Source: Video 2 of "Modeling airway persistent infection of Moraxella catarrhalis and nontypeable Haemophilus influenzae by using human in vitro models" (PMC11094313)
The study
The authors grow airway epithelial cells from COPD donors on porous transwell membranes at an air-liquid interface, with the epithelium on the upper (standard) or lower (inverted) face of the membrane. They add Moraxella catarrhalis (strain AERIS 415) or nontypeable Haemophilus influenzae (strain Fi176) for 1 h, wash, and follow the infection by microscopy.

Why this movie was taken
The text cites Supplementary Movie 2 when describing how M. catarrhalis interacts with the epithelium over longer infections. The file has no caption. It is a single panel: a greyscale view, apparently transmitted light, with an orange-yellow overlay whose meaning is not stated. It appears to be a time-lapse, but this is not confirmed. Standard or inverted configuration, frame interval, total duration and scale are not given, and no clock or scale bar is visible in the frames supplied.

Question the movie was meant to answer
Does the appearance of the epithelial surface change during infection with M. catarrhalis, and if so, where and how?

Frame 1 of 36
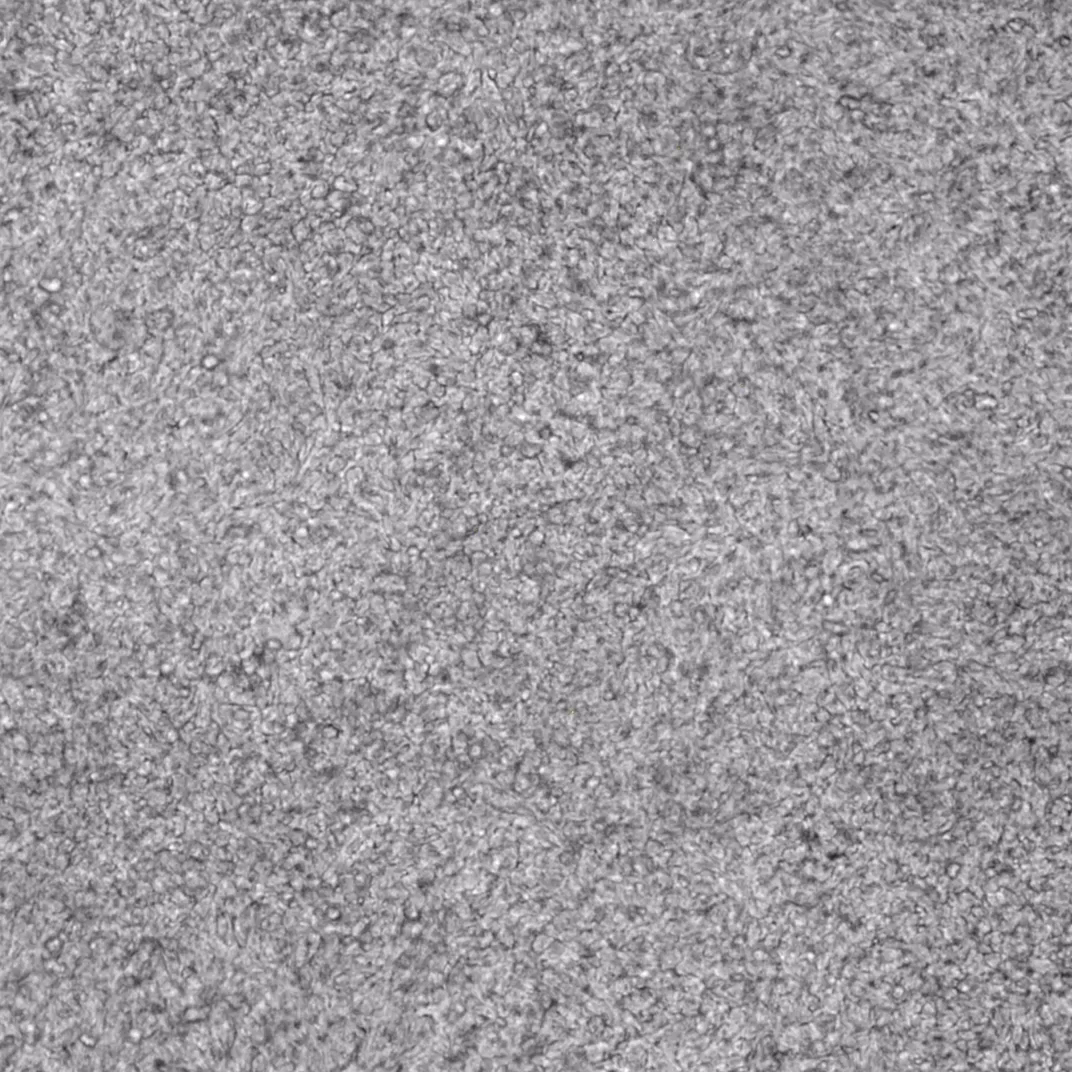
The airway epithelium from a COPD donor starts this movie as an unbroken sheet: tightly packed cells fill the field, with no gap, detached patch or raised cluster. In cultures like this, basal cells sit on the porous membrane and renew the layer, while ciliated and secretory cells face the air. Tight junctions seal neighbours together, secreted mucins trap particles and beating cilia sweep them away, so a bacterium must adhere to the surface or its mucus to persist. M. catarrhalis is known from other work to attach through surface adhesins such as UspA1 and to form aggregates. The experiment asks whether, after a one-hour exposure and a wash, the survivors change this surface.

The contrast is unlabelled and comes from cell borders and refraction through a thick layer, so cell types, cilia and single bacteria cannot be told apart. The fine, cobbled texture varies gently across the sheet, probably with local cell packing, thickness or focus. Scattered small, bright, rounded bodies may be shed or rounding cells, or mucus droplets; COPD epithelium could produce these without infection. The overlay signal is essentially absent, so whatever it reports is at or below detection, making this a useful baseline but not proof that bacteria are absent.

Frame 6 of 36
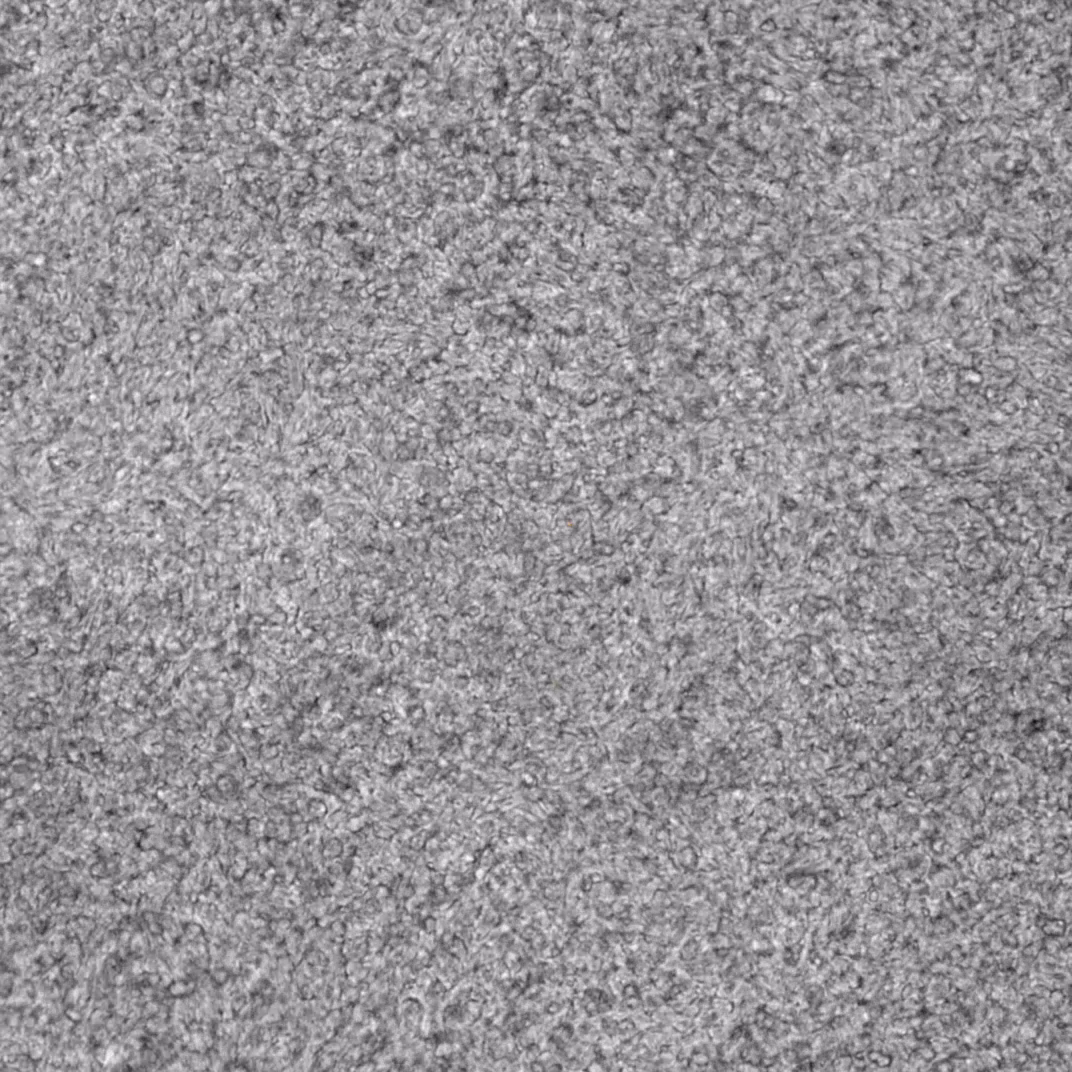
The epithelium is still holding together as a continuous barrier, with no gap, lifted patch or raised cluster. Over the first two steps the whole sheet slides together by just under 3% of the field's width and then stays put, most simply the culture settling on the microscope rather than cells crawling past one another. After that the broad pattern of denser and paler areas stays in register while the finest texture keeps changing. Mucus and cilia moving over cells that hold their places would do this, but small focus changes through a thick layer could look similar, so I would not call it an infection response.

The one candidate event is very local: a tiny overlay spot, smaller than the cell outlines around it, appears late in the interval and stays in almost the same place across two successive frames. That suggests something attached to or inside the layer rather than drifting in mucus. If the overlay marks bacteria, it could be a small adherent group; if it marks damage, a single dying cell or fragment. The surrounding cells look unaltered, so neither reading is favoured yet.

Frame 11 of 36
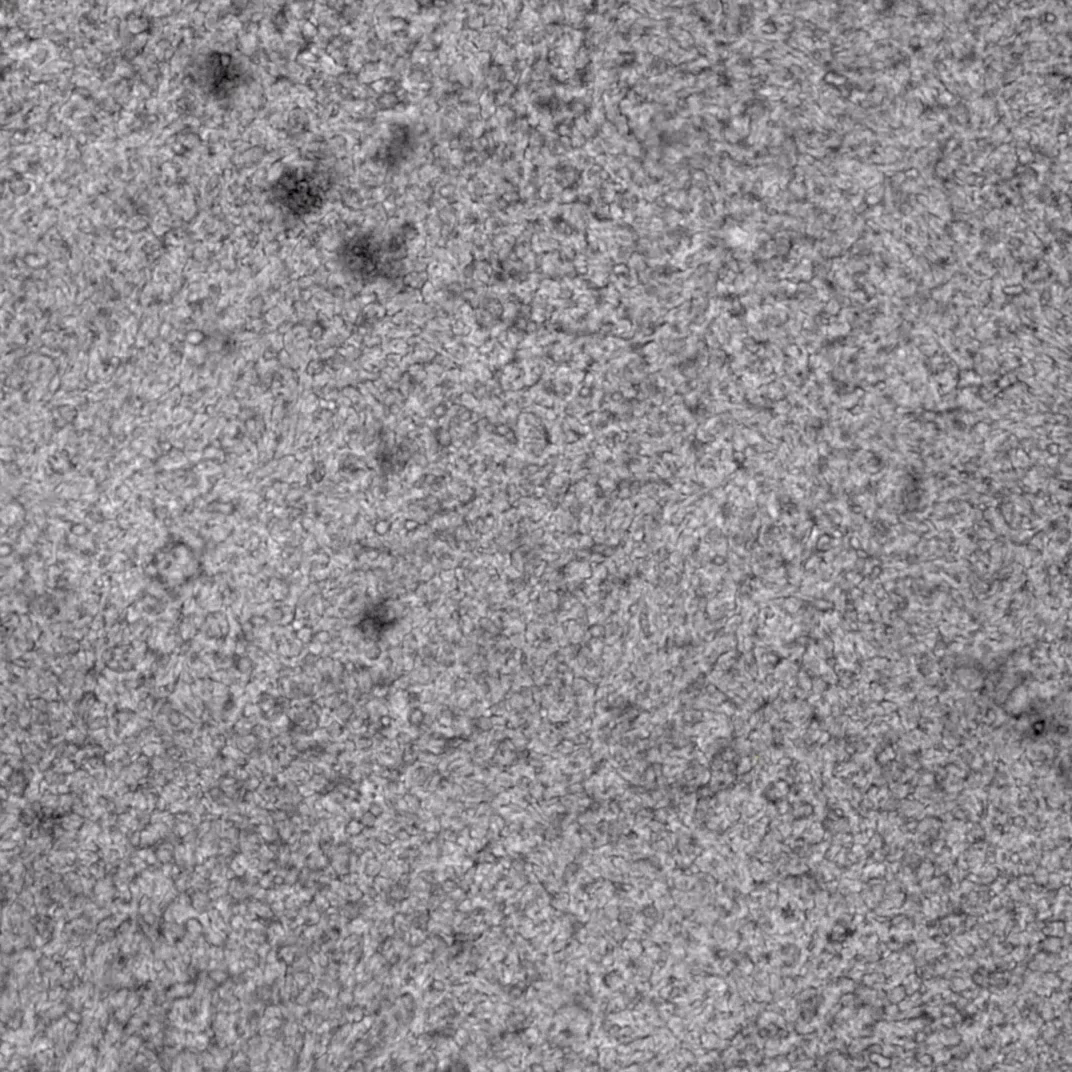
The epithelium now carries discrete dark foci, the first sustained change in its surface. They emerge from faint shading, some of it already present at the last note, then darken and widen in place until the largest span several cell outlines. Separate, stationary spots that enlarge step by step are what bacteria surviving the wash would produce by adhering and dividing into microcolonies; M. catarrhalis readily aggregates. I think that is the likeliest reading, but mucus plugs or small heaps of rounding, extruding cells could also block light this way, and individual bacteria are not resolved.

One focus builds over several frames, then is almost gone in a single step while its neighbours remain. It probably detached or was swept off, suggesting a loosely held surface deposit. The sheet beneath and between foci stays continuous.

The earlier overlay spot has vanished, weakening my suggestion of stable attachment. The foci carry no visible overlay, so whatever it reports is not detectably accumulating there.

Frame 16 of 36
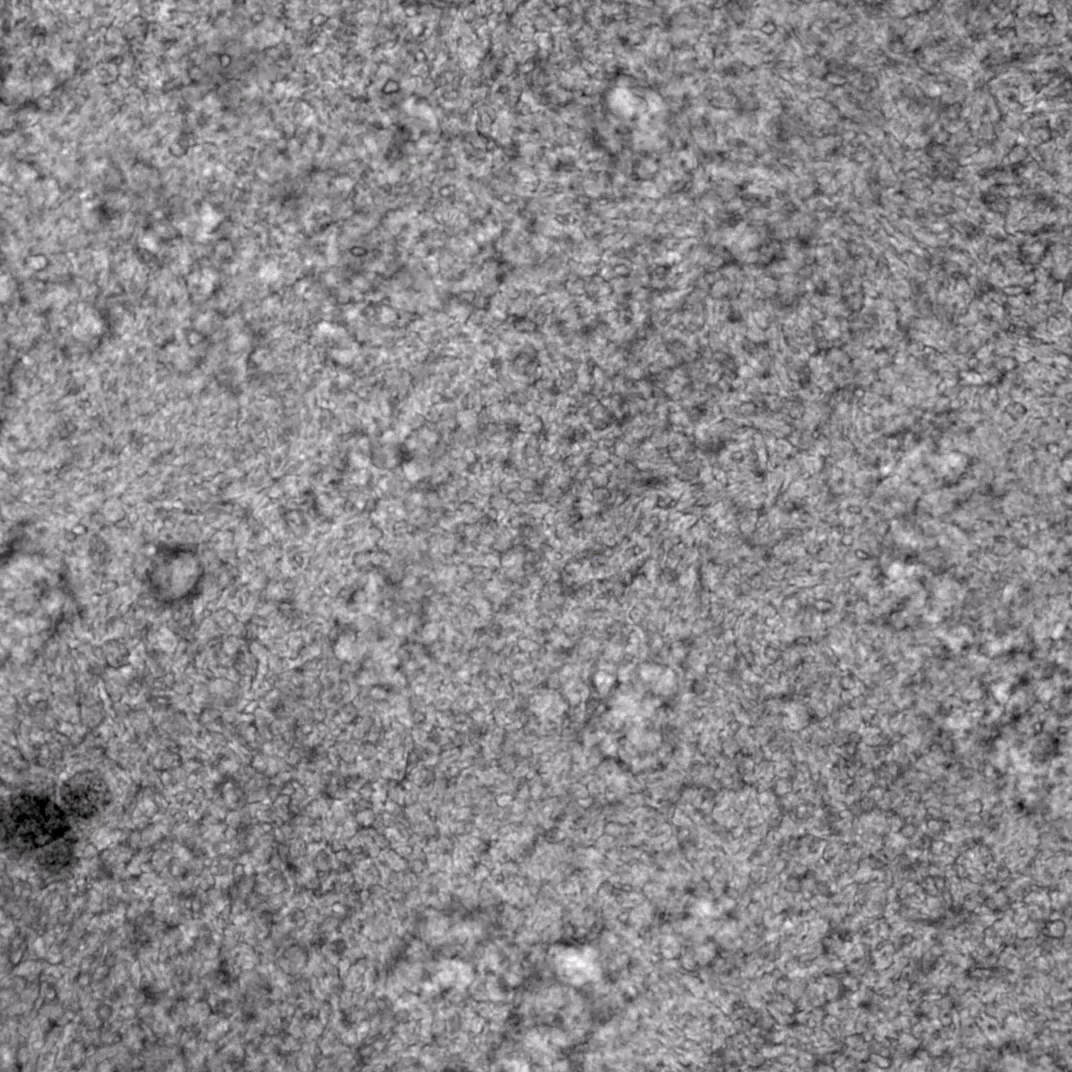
The surface has moved from building foci to losing the dark look of most of them. Three foci, two of them far from the third, go in the same single step, another follows one step later, and the upper group first keeps darkening, with a neighbour joining it, then fades over about two frames. If these are M. catarrhalis microcolonies, aggregates may be dispersing or being swept off, though mucus plugs would clear similarly. Some sites do not simply return to the look of the sheet but turn brighter than it, so part of the loss may be material that stays and switches from blocking light to bending it, or a shift in height or focus. One mass near the edge instead grows dense and lobed, so focus alone cannot explain everything.

The epithelium itself now looks rougher. Clusters of bright, rounded bodies appear and persist, several close to where foci faded, which could mean cells swelling, rounding or being extruded, or mucus secretion. Small dark-rimmed bodies remain at some former foci, visible within at least one before it cleared. A separate pale spot, where no focus had stood, has become a distinct small ring, dark-rimmed and pale inside. The sheet stays continuous, and without visible overlay the link to bacterial damage remains a guess.

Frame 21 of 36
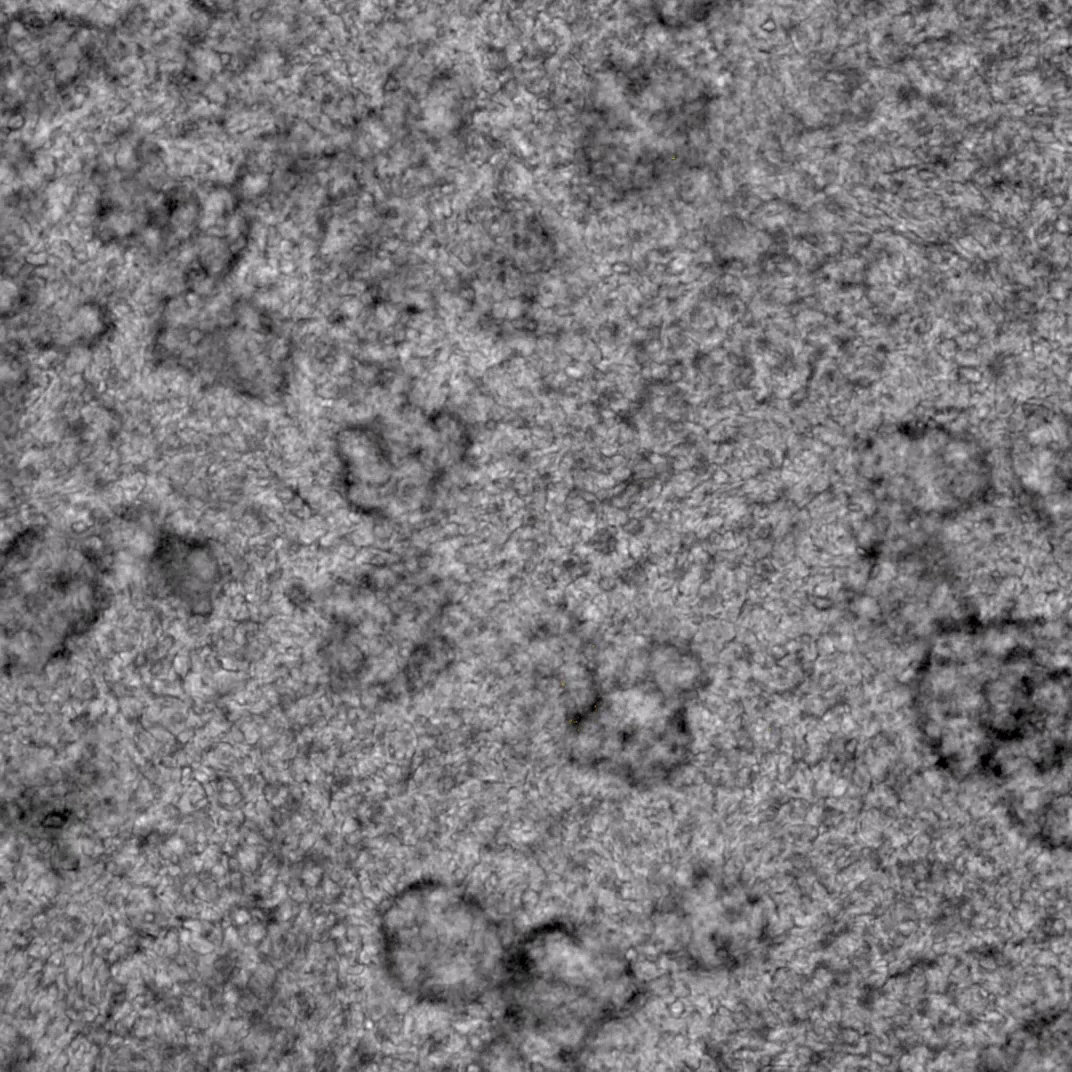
The epithelial surface is remodelling into rounded, dark-rimmed patches, each spanning many cell outlines, which together now take up roughly an eighth of the field. Some arise where bright clusters stood, and others over or beside sites where dark foci had faded: about half of the larger early foci already lie in patch territory, more than twice what chance placement would give. So the foci's sites kept something after the foci themselves disappeared, either residual bacteria or altered cells, and the bright clusters look less like isolated rounding cells and more like early stages of these patches. Over successive frames the rims darken and several patches spread, with two neighbours now abutting, while fine texture between them stays continuous.

A dark rim around a paler interior suggests a step in height that bends light. Regrowing *M. catarrhalis* colonies on or within the layer would fit the shared sites; groups of cells swelling, lifting or sinking, or mucus mounds, remain alternatives. Nothing here shows a breached barrier.

The dense edge mass thins mostly within two frames, leaving a small dark-rimmed body within its footprint, which supports dispersal of loosely held material around an existing structure. Overlay is limited to isolated specks, some at or beside the dark margin of one patch, too sparse to indicate bacteria or cell death.

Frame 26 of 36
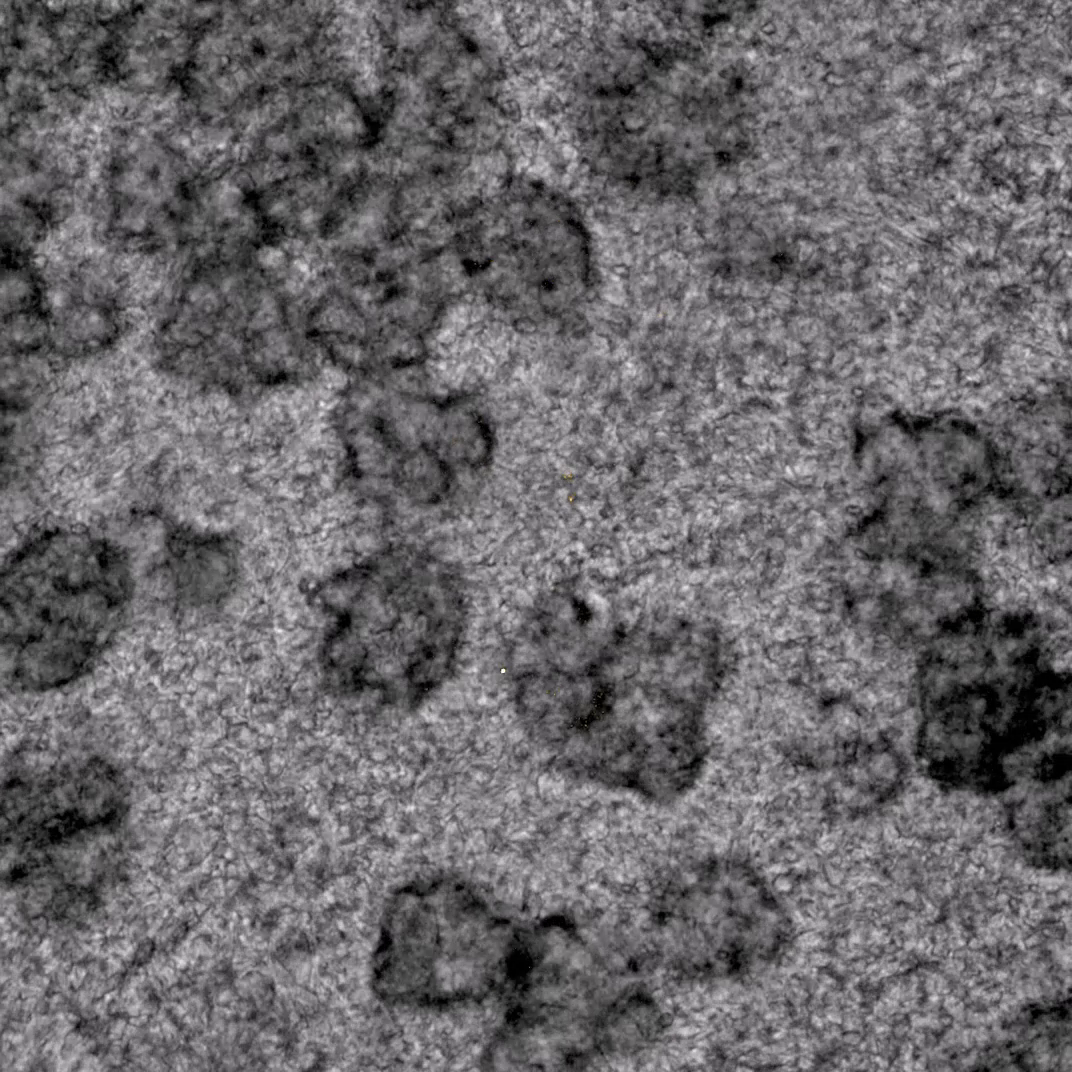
The remodelled patches are now consolidating and joining, covering about three times as much of the epithelium as five frames ago, over a third of it. They stay anchored and change gradually: interiors that were pale darken, lobed margins creep outward, and gaps fill until one group forms a nearly continuous dark area. Every site of a larger early focus now lies within a patch. The edge mass is the clearest case: after thinning to a faint trace it darkens again in the same place and widens into a patch, as bacteria left behind and regrowing would produce.

This weakens my picture of a simple raised or sunken rim, since whole interiors now block or scatter more light. Adherent *M. catarrhalis* thickening into biofilm-like colonies would fit the growth, the return to old sites, the persistence and the merging, but so would groups of epithelial cells crowding, folding or swelling where they had been altered. No large patch clears, unlike the earlier foci, although one small, compact body fades.

Between patches the fine cellular texture remains, so no open breach is evident. Overlay specks recur in a dark crease of the central patch and now also in the upper group, and a few lie in unpatched sheet, still too sparse to identify bacteria or dying cells.

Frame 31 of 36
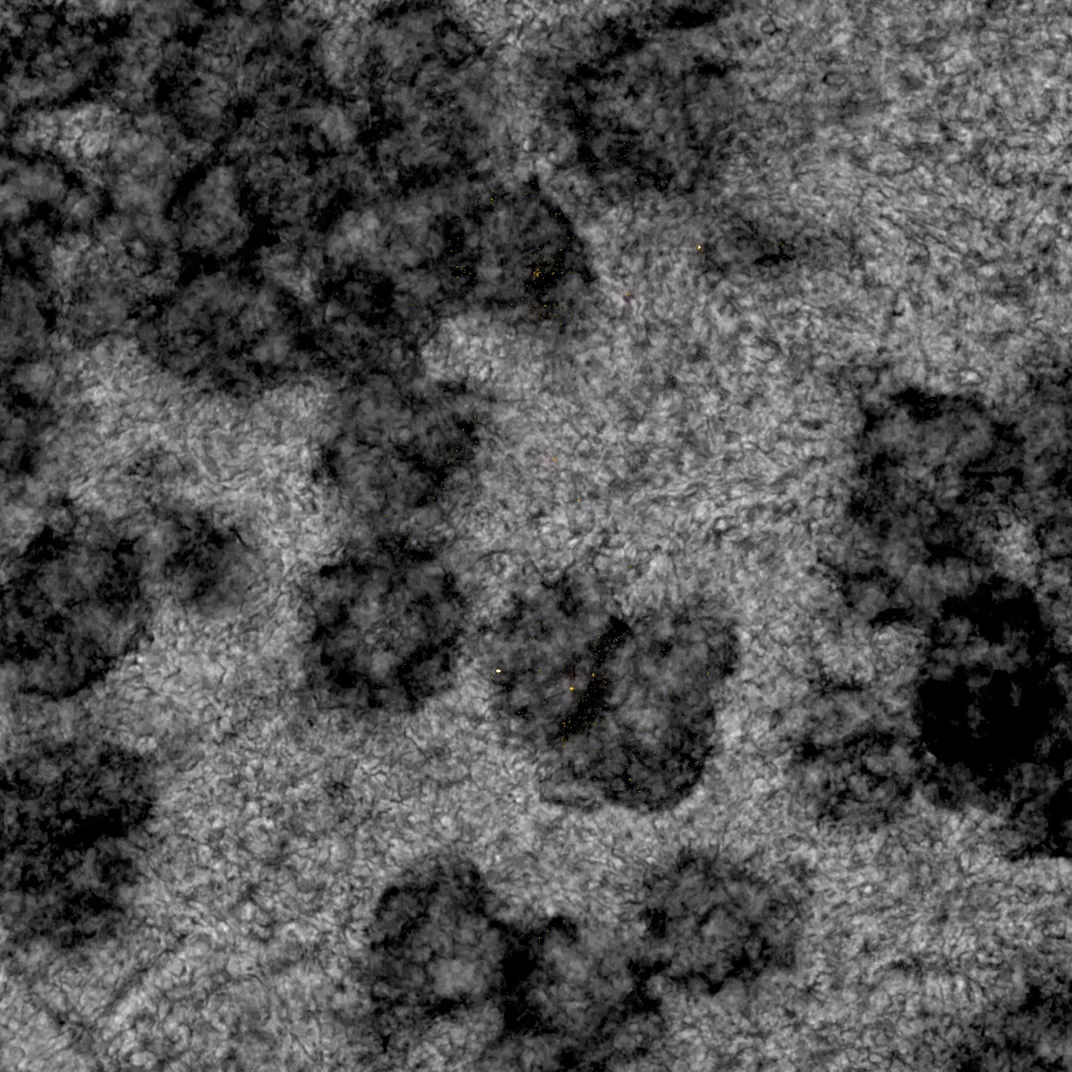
The patches are thickening and still spreading: their interiors darken steadily until many pale centres and separate rims are lost, and together they now occupy about half of the field, roughly a third more than at the last note, through modest outward creep and filling of gaps. Within the footprint they already had, the light getting through falls by about a third relative to the surrounding sheet. The densest, near one edge, becomes almost opaque, the upper group closes into a nearly continuous mass, and none of the large patches clears. Adherent *M. catarrhalis* building layered, biofilm-like colonies would explain growth in place and persistence, and I still favour it. Crowded or folding epithelium remains possible: the central patch's crease lengthens into a dark groove between two lobes, as abutting colonies or buckled tissue might form.

The sheet between patches stays continuous, with streaky texture in places that could reflect cells under tension, though mucus strands or focus could do the same.

Overlay specks persist along the groove and in the upper group. The most opaque patch shows almost none, so the overlay does not simply follow patch thickness; it supports neither widespread death nor labelled bacteria filling the patches.

